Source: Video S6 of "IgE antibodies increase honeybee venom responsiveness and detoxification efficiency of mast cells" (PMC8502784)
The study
The authors use cultured mouse and human mast cells to ask how IgE affects mast cell responses to honeybee venom, and whether substances released by mast cells, such as heparin and proteases, alter the venom's toxicity.

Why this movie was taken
It belongs to a series in which mouse 3T3 fibroblasts in chamber slides receive venom, either untreated or pre-mixed with supernatant from activated mast cells; in some conditions the supernatant was first treated with protamine (a heparin antagonist) or protease inhibitor. By file number, this is the mouse mast cell supernatant treated with protamine, but the frames carry no treatment label; untreated venom or another condition of the series cannot be excluded. Fluo-4 (green) is a calcium dye loaded into the fibroblasts; To-Pro-3 (turquoise) is a viability dye that marks nuclei of dead cells. Single-panel confocal fluorescence time lapse, started immediately after venom addition; printed clock 0 to 59 min, 163 frames. Scale bar 50 µm.

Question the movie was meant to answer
Do the fibroblasts stay alive or die under this venom condition, and with what timing?

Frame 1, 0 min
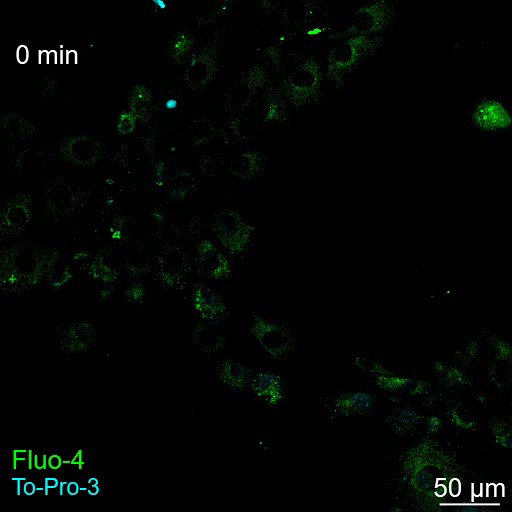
These 3T3 fibroblasts form a patchy adherent layer bordering a large cell-free gap, and what is being tested is whether their plasma membranes hold against honeybee venom. A healthy fibroblast pumps calcium out and into its stores, keeping cytosolic calcium roughly ten-thousand-fold below that of the medium. From other work, melittin, the venom's main cationic peptide, permeabilises macrophage membranes within a minute (PMC5596576), and phospholipase A2 helps by cleaving lipids. A breach should let calcium in, raising Fluo-4, then let Fluo-4 leak out and To-Pro-3 reach the DNA. Mast cell heparin, being polyanionic, can bind melittin, and proteases could degrade venom components. But this is the first of the four fibroblast movies in the mouse series, so it probably shows venom alone, with no mast cell products added.

At the start, most cells look intact and at low calcium: Fluo-4 is dim in spread cytoplasm around dark nuclei that exclude To-Pro-3. Brighter perinuclear grains are probably dye trapped in organelles. One isolated, compact cell is much brighter, suggesting high calcium or simply greater dye content and thickness. A small, intensely To-Pro-3-positive body is probably the nucleus of a cell that died before venom could act. Several nuclei along the gap's lower margin, and in the patch of cells across the gap, already carry faint To-Pro-3, so slight permeabilisation may have begun, or those cells were damaged beforehand.

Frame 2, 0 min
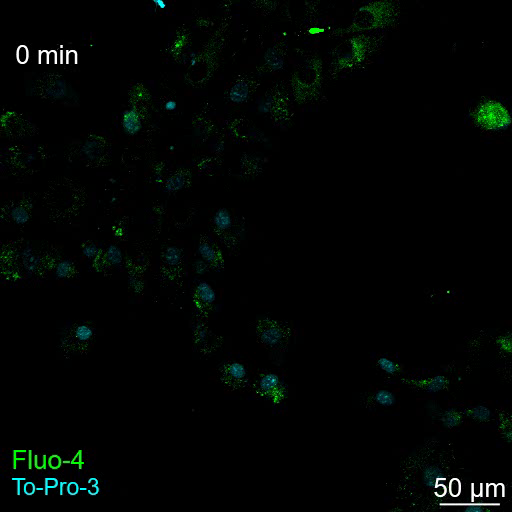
The fibroblasts' plasma membranes are failing in less than a minute, across much of the layer. To-Pro-3 now marks many nuclei that excluded it before, including that of a gap-edge cell whose nucleus was dark. As dye entered, that cell's smooth cytoplasmic Fluo-4 largely disappeared, leaving grains around the nucleus. Soluble dye has probably leaked out through the same lesions, while dye trapped in organelles stays. Speckles within the To-Pro-3-positive nuclei are probably chromocentres, the dense heterochromatin of mouse cells.

I see no layer-wide Fluo-4 rise first: Fluo-4 over the whole field falls by about a quarter. Calcium may have surged between frames, or leakage may have hidden it. Nuclei that were faint at the gap's lower margin have brightened, favouring early venom permeabilisation over old damage. Failure is uneven: several cells along the upper edge and the isolated bright cell still hold Fluo-4 and exclude To-Pro-3. Such speed suggests melittin pores with little or no neutralisation, as expected of venom that met no mast cell products.

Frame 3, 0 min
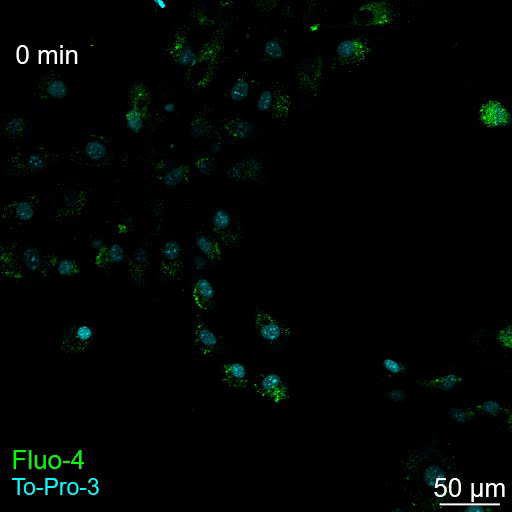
Permeabilisation is now reaching the fibroblasts that had held out, still within the first minute. Along the upper gap edge, a cell that was bright with Fluo-4 around a dark nucleus now has a To-Pro-3-positive nucleus and only perinuclear grains. The isolated bright cell has also admitted To-Pro-3 while keeping much of its Fluo-4, so its membrane is breached but dye loss lags, perhaps because it is compact and heavily loaded.

Another upper-edge cell has lost most of its cytoplasmic Fluo-4 while its nucleus remains dark. Early lesions may be leaking dye before enough To-Pro-3 binds DNA to be visible, although a focus change could contribute. At least two upper cells still show dark nuclei.

In the lower layer, nuclei have brightened as To-Pro-3 keeps entering. They stay rounded, without fragmentation, which, with this speed, fits direct lysis better than apoptosis. A few right-hand nuclei dimmed, probably through focal shift rather than resealing.

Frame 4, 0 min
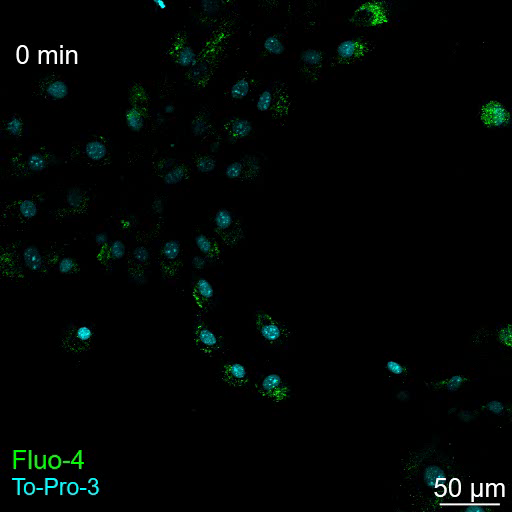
The last intact fibroblasts are being breached, and the order of events is now clearer: small Fluo-4 molecules can escape before To-Pro-3 staining becomes visible. The upper-edge cell that had lost its cytoplasmic Fluo-4 around a dark nucleus now has a clearly To-Pro-3-positive nucleus, which supports early leakage over a focus change as the main cause. Its elongated neighbour, whose nucleus was dark, now shows faint nuclear To-Pro-3 and seems to be at the start of the same sequence.

The cell at the top of the field is the clearest remaining holdout. Its nucleus still excludes To-Pro-3 while its perinuclear Fluo-4 has brightened, possibly because calcium is entering through early lesions too few to drain the dye, though a focal shift could also do this.

Deeper in the layer, several faint nuclei have gained To-Pro-3, probably as more dye reaches their DNA, with some contribution from focus. Survivors differ only in delay so far, giving no sign of lasting protection.

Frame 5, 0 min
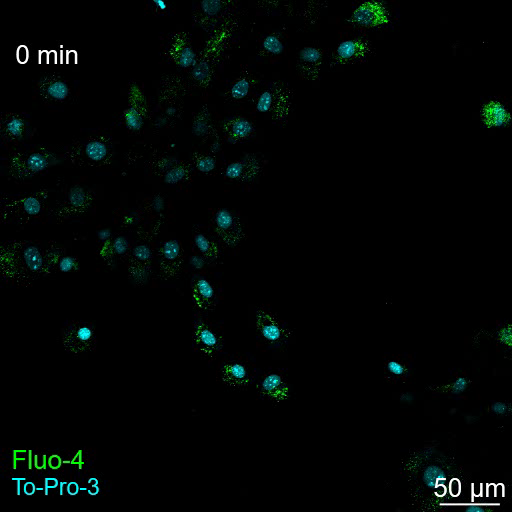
The last bright holdout has now been breached: the fibroblast at the top of the field admits To-Pro-3 into its previously dark nucleus while its perinuclear Fluo-4 stays bright. This supports the idea that its brightening came with early membrane lesions, though it doesn't prove calcium entry. Its elongated neighbour has progressed too, gaining nuclear To-Pro-3 and losing much of its Fluo-4 except for a granular strip. Most visible nuclei are now stained before the clock reaches one minute, but not all cells have failed: an upper-left cell with granular Fluo-4 and dim cells at the very top edge still show no stained nucleus.

Some dead cells are also shifting. A group in the left of the layer has moved together by roughly 3 µm, while many neighbours stayed put. That rules out simple stage drift; loosened adhesions or released tension in the layer are probable, though fluid movement could contribute. Across the gap, the patch is coming apart: cells slide in another direction and several stained nuclei are fading out of the focal plane together with their Fluo-4, so these cells are probably lifting off. The nuclei remain rounded and unfragmented.

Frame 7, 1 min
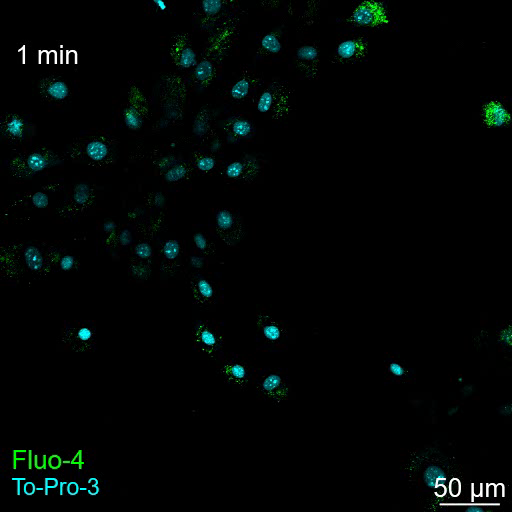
The fibroblasts are past initial permeabilisation: To-Pro-3 is still loading onto DNA, granular Fluo-4 fades in many of them, and their nuclei are starting to condense. The top-of-field cell that held out longest now shows a brighter nucleus with distinct chromocentres, as does a nucleus in the upper layer that was barely stained. Many gap-edge nuclei shrink in area by 10–20% as they brighten, some becoming nearly uniform. Dye loading alone would make them look larger, so the chromatin is probably compacting after lysis.

Along the gap's lower margin, perinuclear Fluo-4 roughly halves, so the earlier idea that organelle dye simply stays behind needs revising. Organelle membranes may now be leaking dye or calcium; bleaching or focus could add to this, though the top cell and the isolated cell stay bright.

The left group keeps moving, one nucleus by about 8 µm, while nearby nuclei hardly move, which strengthens the case for local loss of adhesion or tension release. Across the gap, a spindle-shaped cell and most of its small neighbours have almost vanished, probably lifting or sliding out of the focal plane rather than losing their nuclear stain. Nuclei remain unfragmented, and none visibly clears To-Pro-3 as a sign of recovery.

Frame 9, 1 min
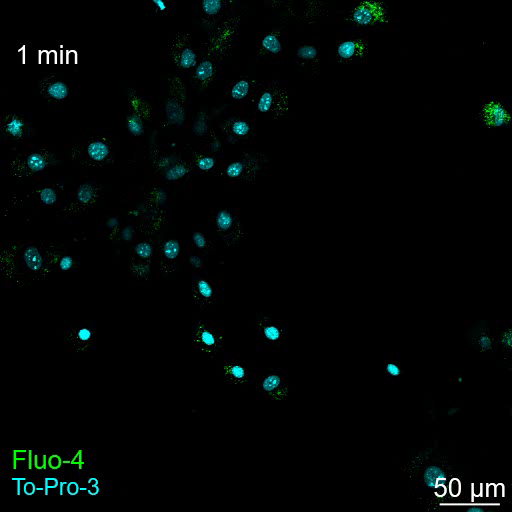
A few late fibroblasts are still being permeabilised while the rest lose their remaining Fluo-4. In the upper-left layer, one cell whose nucleus was barely visible gains faint To-Pro-3 step by step as its granular Fluo-4 shrinks. A nucleus also appears in a cell across the gap, through dye entry or movement into focus.

Elsewhere, lower-margin nuclei keep brightening and shrinking, and perinuclear Fluo-4 fades in most cells. The isolated and top cells look bright but also lose roughly a quarter to a third of their Fluo-4 here, much like the dimmer cells, so this interval alone doesn't separate organelle leakage from bleaching. In the companion movie whose fibroblasts survive, however, Fluo-4 is still above 90% of its starting level at this time, so most of the loss since venom addition must come from damage.

In the left group, one nucleus moves another 7 µm or so toward the layer's interior, its neighbour about half as far, while others barely move. This inward pull fits residual tension and loosened adhesion, but fluid flow isn't excluded. Nuclei remain unfragmented, still favouring lysis over apoptosis.

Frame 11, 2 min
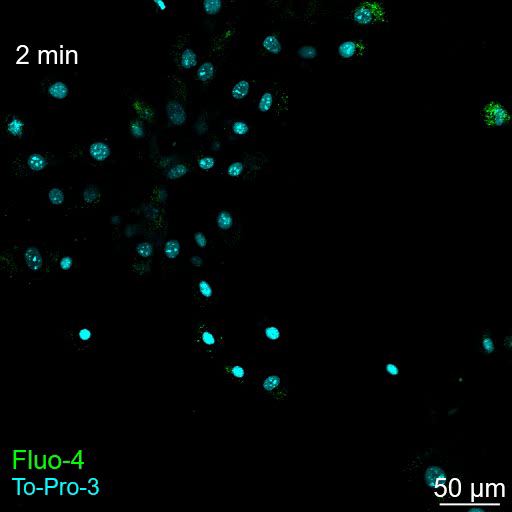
The slowest fibroblasts are completing the same lytic sequence as the rest, and the remaining granular Fluo-4 is draining away. The late upper-left cell now has a clearly To-Pro-3-positive nucleus with visible chromocentres, and its nucleus brightens while those beside it stay steady. That supports real dye entry over a focus change. Across the gap, a cell gains a well-stained nucleus stepwise as its Fluo-4 fades, although it also shifts slightly and may be coming into focus.

The elongated upper-edge cell loses most of its granular strip, mainly late in the interval, and lower-margin grains thin further. The isolated cell and the top cell still keep theirs, so organelles probably fail at different times in different cells.

In the left group, one nucleus travels another 6–7 µm inward and its neighbour about 4 µm, dimming as it goes, probably by leaving the focal plane. A faint nucleus emerges deeper in the layer, through staining or movement into focus. No cell shows recovery.

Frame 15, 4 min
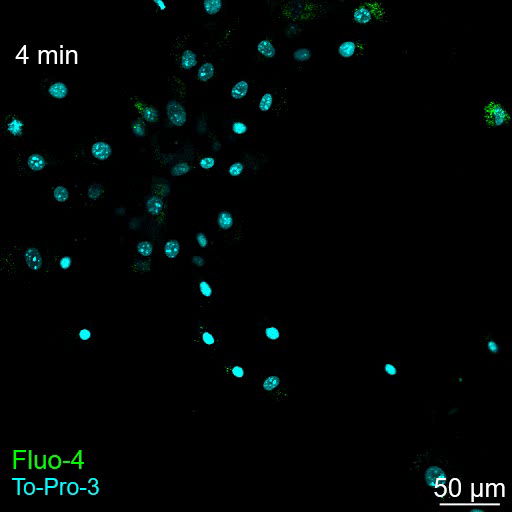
A few fibroblasts are still becoming To-Pro-3-positive 2 to 4 minutes after venom. One upper-left cell that showed only granular Fluo-4 gains a stained nucleus stepwise, with a chromocentre, while its grains shrink. A deeper nucleus brightens and sharpens as it shifts about 6 µm, so focus probably adds to staining there. Overlying cells may slow venom access.

A cell at the top edge, until now only a dim cytoplasm, shows the calcium response the others lacked. Between about 3 and 4 minutes its granular Fluo-4 rises three- to fourfold just as To-Pro-3 first appears in its nucleus. Calcium entering through fresh lesions is the probable cause, although contraction or movement into focus could add to it. A few scattered late cells thus remain after the first-minute wave.

Two stained upper nuclei now slide about 5–6 µm into the layer, while the left group creeps inward from the opposite side. Convergence favours residual tension over uniform flow. Nuclei continue to shrink, by up to about 15% here. Elsewhere Fluo-4 grains thin, including the top holdout's; the isolated cell stays bright. Nuclei remain unfragmented, and none clears To-Pro-3.

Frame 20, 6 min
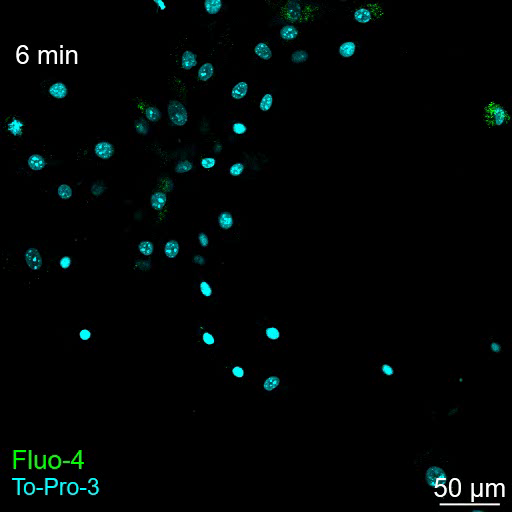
The fibroblast at the top edge is now being permeabilised further. To-Pro-3 builds up gradually in its nucleus, roughly threefold, while the cell stays nearly in place and its raised granular Fluo-4 holds. This favours a real breach with sustained calcium over movement into focus. Just below it, a barely visible nucleus becomes strongly stained with clear chromocentres, mostly by 5 minutes. It shifts about 5 µm as it brightens, so focus may contribute. Venom is thus still overcoming stragglers after several minutes, which again looks like delay rather than protection.

In cells breached earlier, organelle Fluo-4 keeps draining: the lower-margin grains are almost gone and one upper-edge cell has lost its last ones. The isolated cell remains brighter than the rest but is slowly falling.

The left group moves another 2–5 µm inward and the upper pair about 3–4 µm from the opposite side, consistent with residual tension drawing a loosened layer together. Nuclei stay unfragmented, and none clears To-Pro-3; one dimming across the gap is also shifting and probably leaving focus.

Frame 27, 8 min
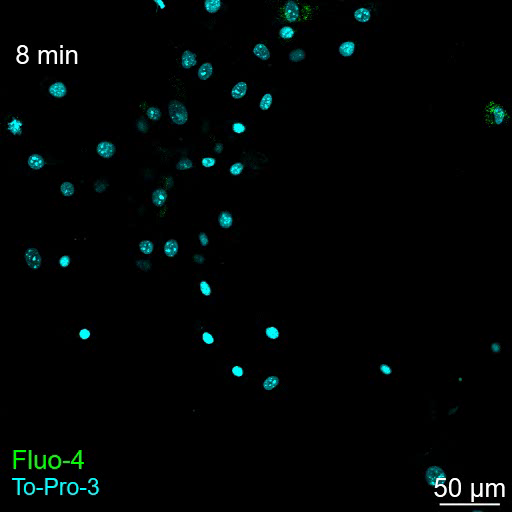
The top-edge fibroblast is finishing its To-Pro-3 loading while its Fluo-4 remains high: nuclear stain rises and chromocentres sharpen, and its granular Fluo-4 gathers mainly on one side of the nucleus without a clear overall loss. The dye continues to load while the cell stays nearly in place, which further supports a sustained membrane breach rather than a brief lesion that resealed. The nucleus just below brightens and contracts in area by about a quarter, repeating the condensation seen in cells breached earlier. In those, shrinkage is now levelling off; some gap-edge nuclei have lost 40–60% of the area they showed when first stained, others only about 20%.

Organelles elsewhere are losing their remaining Fluo-4 signal. The fibroblast beside the top-edge cell loses nearly all its grains, and those deeper in the layer thin out. The isolated cell falls by nearly half, far faster than fibroblasts that survive in the companion movie, so this is not just bleaching.

The left group creeps inward by only about 2–3 µm and the opposite upper cells by 1–2 µm, so residual tension is probably running down. No nucleus fragments or clears To-Pro-3, and no cell shows recovery.

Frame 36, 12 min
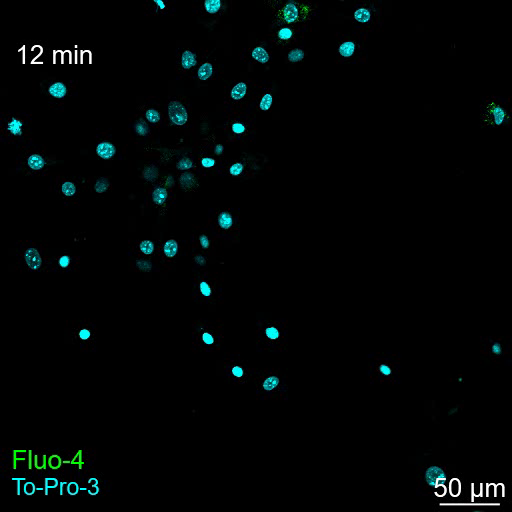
The fibroblast layer is now almost entirely dead, and what continues is slow loss of organelle contents, with perhaps one or two stragglers. Deep in the crowded part of the layer, two blurred To-Pro-3-positive nuclei emerge. One builds up gradually from about 9 minutes, while the other appears more abruptly near 11 minutes with a little granular Fluo-4 around it. Both could be late-permeabilised cells shielded by their neighbours, but they are diffuse and probably above or below the focal plane. Settling of the dead layer into focus is therefore at least as likely, especially for the abrupt one.

Nearby, the fibroblasts that still had perinuclear Fluo-4 lose most of it stepwise, and the isolated cell's grains become sparser. The top-edge cell is the exception: its granular Fluo-4 peaks at about 9 minutes, several minutes after its breach, and only then starts to fall, so its organelles outlast its plasma membrane for longer than most.

Most nuclei hold position, with shifts of at most about 2–3 µm, suggesting that tension is nearly spent. None fragments or clears To-Pro-3, so membrane integrity isn't restored.

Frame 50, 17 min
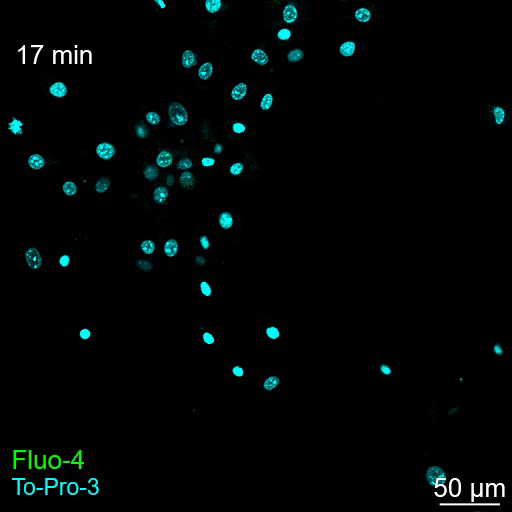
At least one fibroblast in the crowded interior is only now losing its barrier to To-Pro-3, more than 12 minutes after venom. Where there had been only a faint trace of granular Fluo-4, a nucleus emerges at about 13 minutes and stains clearly by 15, with sharp chromocentres. It brightens in place while most neighbouring nuclei change little, so dye entry is more likely than settling into focus. The two blurred nuclei beside it also brighten somewhat, making late permeabilisation more plausible for them than I allowed, though focus still can't be excluded. Crowding probably delays venom or dye access.

The last strong organelle Fluo-4 is also disappearing. The top-edge cell loses its patch by about 15 minutes and the isolated cell keeps only traces by 17. Their nuclei remain sharply stained, so leaving focus can't explain it; dye leakage or calcium loss from organelles is likely, with bleaching possible. Nuclei barely move, and none fragments or clears To-Pro-3, so the delays still end in death.

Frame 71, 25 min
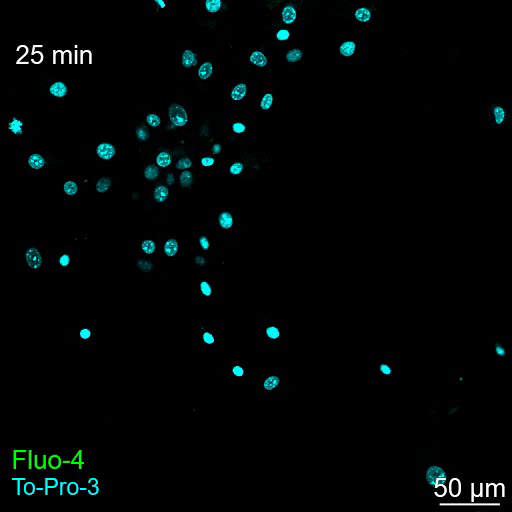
The fibroblast layer has reached a plateau in which almost all cells are dead. I see no newly stained bright nucleus from 17 to 25 minutes, although two late interior nuclei still gain a little To-Pro-3 and a very faint, blurred one emerges toward the gap. The last Fluo-4 around most crowded interior nuclei thins to almost nothing, most likely the end of dye or calcium loss from organelles, with bleaching possible.

Two weak signals run the other way. A Fluo-4 patch at the very top edge, beside the stained cells and without a stained nucleus, roughly doubles, and specks at the gap-facing side of the interior brighten and persist. Either could be a cell still holding its membrane with calcium creeping up, though both are near the limit of what can be seen.

Nuclei shift by at most about 2 µm, so the tension that probably drew the layer inward is largely spent. They keep To-Pro-3 and their chromocentres, with no sign of DNA breakdown. One star-shaped chromatin mass at the layer's far left is probably a set of condensed chromosomes in a cell killed during mitosis rather than apoptotic fragments. It keeps its shape, as expected if division stopped when the cell lysed.

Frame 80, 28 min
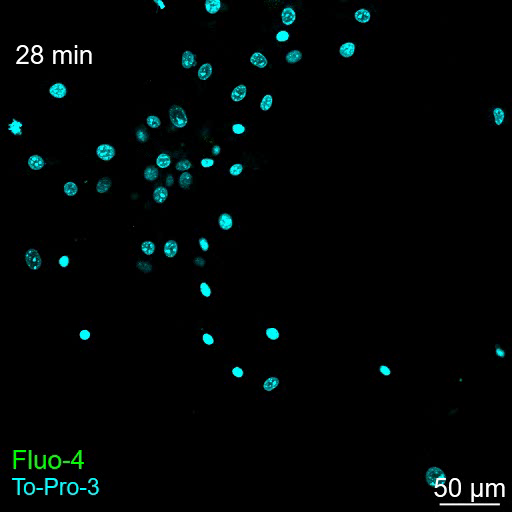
One hidden fibroblast at the top edge appears to be losing its membrane at the end of this quiet stretch. Its Fluo-4 keeps rising from 25 minutes, then falls by more than half within one frame at 28 minutes, before its nucleus takes up visible To-Pro-3. This is the clearest slow brightening so far in a cell that had survived, and probably reports calcium creeping in until a breach lets the dye out, although the cell lies partly outside the field.

Elsewhere the layer stays dead. No nucleus clears To-Pro-3, and chromocentre patterns persist, so the DNA remains accessible to the dye without visible breakdown. The star-shaped chromatin of the probable mitotic cell also keeps its form, adding a little support for division having halted at lysis.

Nuclei on both sides of the gap shift together by only about 1 µm, with their spacing almost unchanged. This is most likely stage drift rather than tension within the layer. Fluo-4 otherwise persists only as faint traces among the crowded interior cells and in one spot across the gap. In such permeable, dye-depleted cells its darkness no longer reports low cytosolic calcium, which has probably equilibrated with the medium.

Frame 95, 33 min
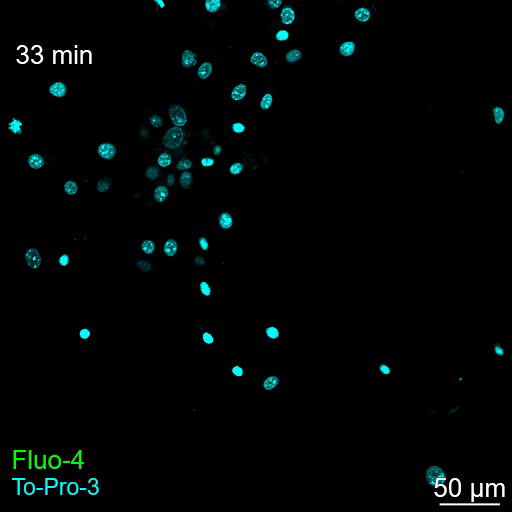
At least two fibroblasts kept their barrier for about half an hour and are breached now. The first is the top-edge cell whose Fluo-4 rose and then collapsed: To-Pro-3 enters its nucleus from about 28–29 minutes and is strong by 32, in place, so late membrane failure is well supported. The second lies in the crowded interior. A large nucleus, invisible through about 32 minutes, shows faintly and then clearly around 33, with a rim and chromocentres, while a few Fluo-4 specks brighten nearby. Its rapid staining in place favours membrane failure, although two neighbouring nuclei dim, one of them almost leaving focus, and shift about 2–4 µm, so local refocusing may contribute. That movement could reflect the cell contracting or collapsing as it fails.

The apparent plateau of death was therefore incomplete: a surviving cell with little Fluo-4 signal is nearly invisible here. Crowding may have shielded the interior cell, but the top-edge cell is not in the crowd as far as the field shows. Cells breached earlier stay stained, without recovery.

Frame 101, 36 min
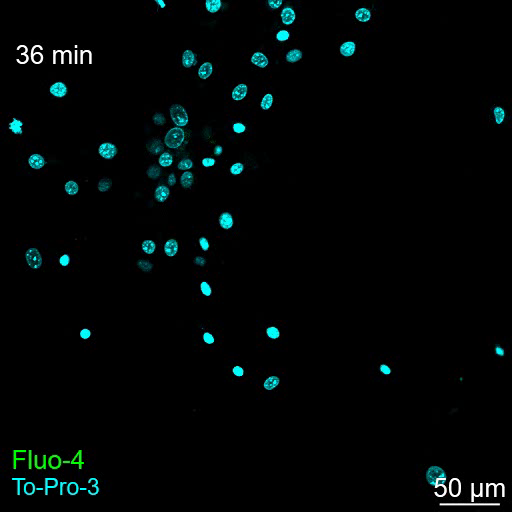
The fibroblast breached at about 33 minutes is finishing its To-Pro-3 loading. Its large nucleus gains a sharper rim, probably heterochromatin lining the nuclear envelope, and clearer chromocentres by about 34 minutes, then changes little. It keeps the stain without clearing, which supports a lasting membrane breach, although focus may have sharpened the rim.

Beside it, another nucleus appears abruptly at 35 to 36 minutes, rising from almost nothing within about a minute and holding one place, with a chromocentre. This is probably one more delayed death in the crowded interior. The neighbour that had been dimming roughly 17 µm away had nearly vanished before this one appeared, and nothing is seen travelling between the two positions, so a simple shift of that nucleus is unlikely; a rise into focus from another depth remains possible. Collapse of the newly lysed cell may be rearranging its dead neighbours, since a small nucleus nearby shifts about 3–4 µm.

The top-edge nucleus and the earlier-breached nuclei stay stained, and the star-shaped chromatin keeps its form. No cell shows recovery, so the venom's effect continues to look delayed in the interior rather than prevented.

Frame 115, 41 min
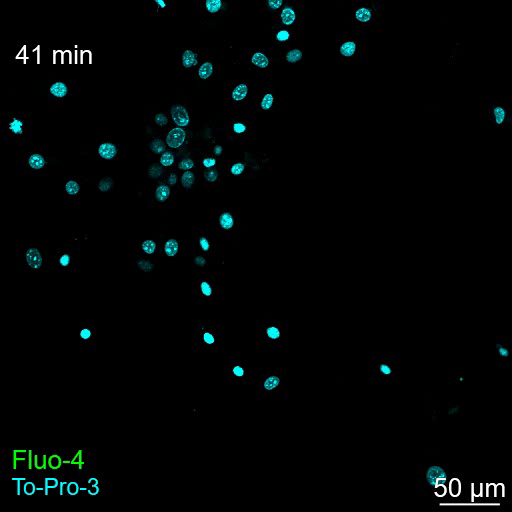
Another fibroblast at the gap-facing side of the crowded interior has probably just lost its membrane barrier, about 40 minutes after venom. No nucleus was visible there through 39 minutes. One then appears with a bright chromocentre at 40 minutes and stays stained at 41. At 40 minutes it emerges in place while its neighbours hardly change, which favours To-Pro-3 entry over refocusing, although a dead cell settling into focus can't be excluded. This is another sign that the slowest deaths are drawn out in the crowded region, perhaps by shielding or by weaker exposure.

By 41 minutes several interior nuclei look slightly dimmer and have shifted about 1 µm together, more probably drift or focus than stain clearance. The Fluo-4 specks beside the large late-breached nucleus are fading. A separate faint trace toward the gap, present for many minutes, neither fades nor clearly brightens, so it may mark a cell that is still intact. A cell at the far edge across the gap moves about 3 µm and dims, probably as it slips or lifts. Most nuclei stay stained, with no sign of recovery.

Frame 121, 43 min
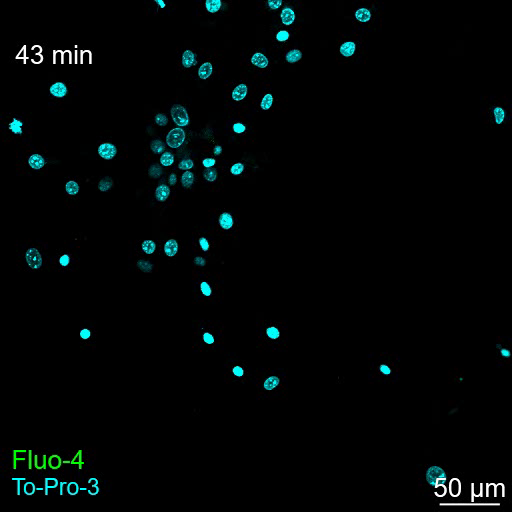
The fibroblast layer shows no clear new death from 41 to 43 minutes: no additional nucleus convincingly takes up To-Pro-3, and none clears it. The nucleus that probably appeared at 40 minutes at the gap-facing side of the crowded interior keeps its stain and bright chromocentre, as expected if its cell has lost its barrier for good. Given the earlier false plateau, a quiet two minutes doesn't exclude another hidden survivor with little Fluo-4.

Several interior nuclei that had dimmed look slightly clearer again, which supports drift or focus over stain loss. The faint Fluo-4 trace toward the gap flickers around an unchanged level, so it gives no evidence of a calcium rise but may still mark a living cell. The dead cell at the far edge across the gap shifts another 1–2 µm and brightens, consistent with loose attachment and movement through focus. The star-shaped chromatin and other nuclei keep their form, with no visible DNA breakdown.

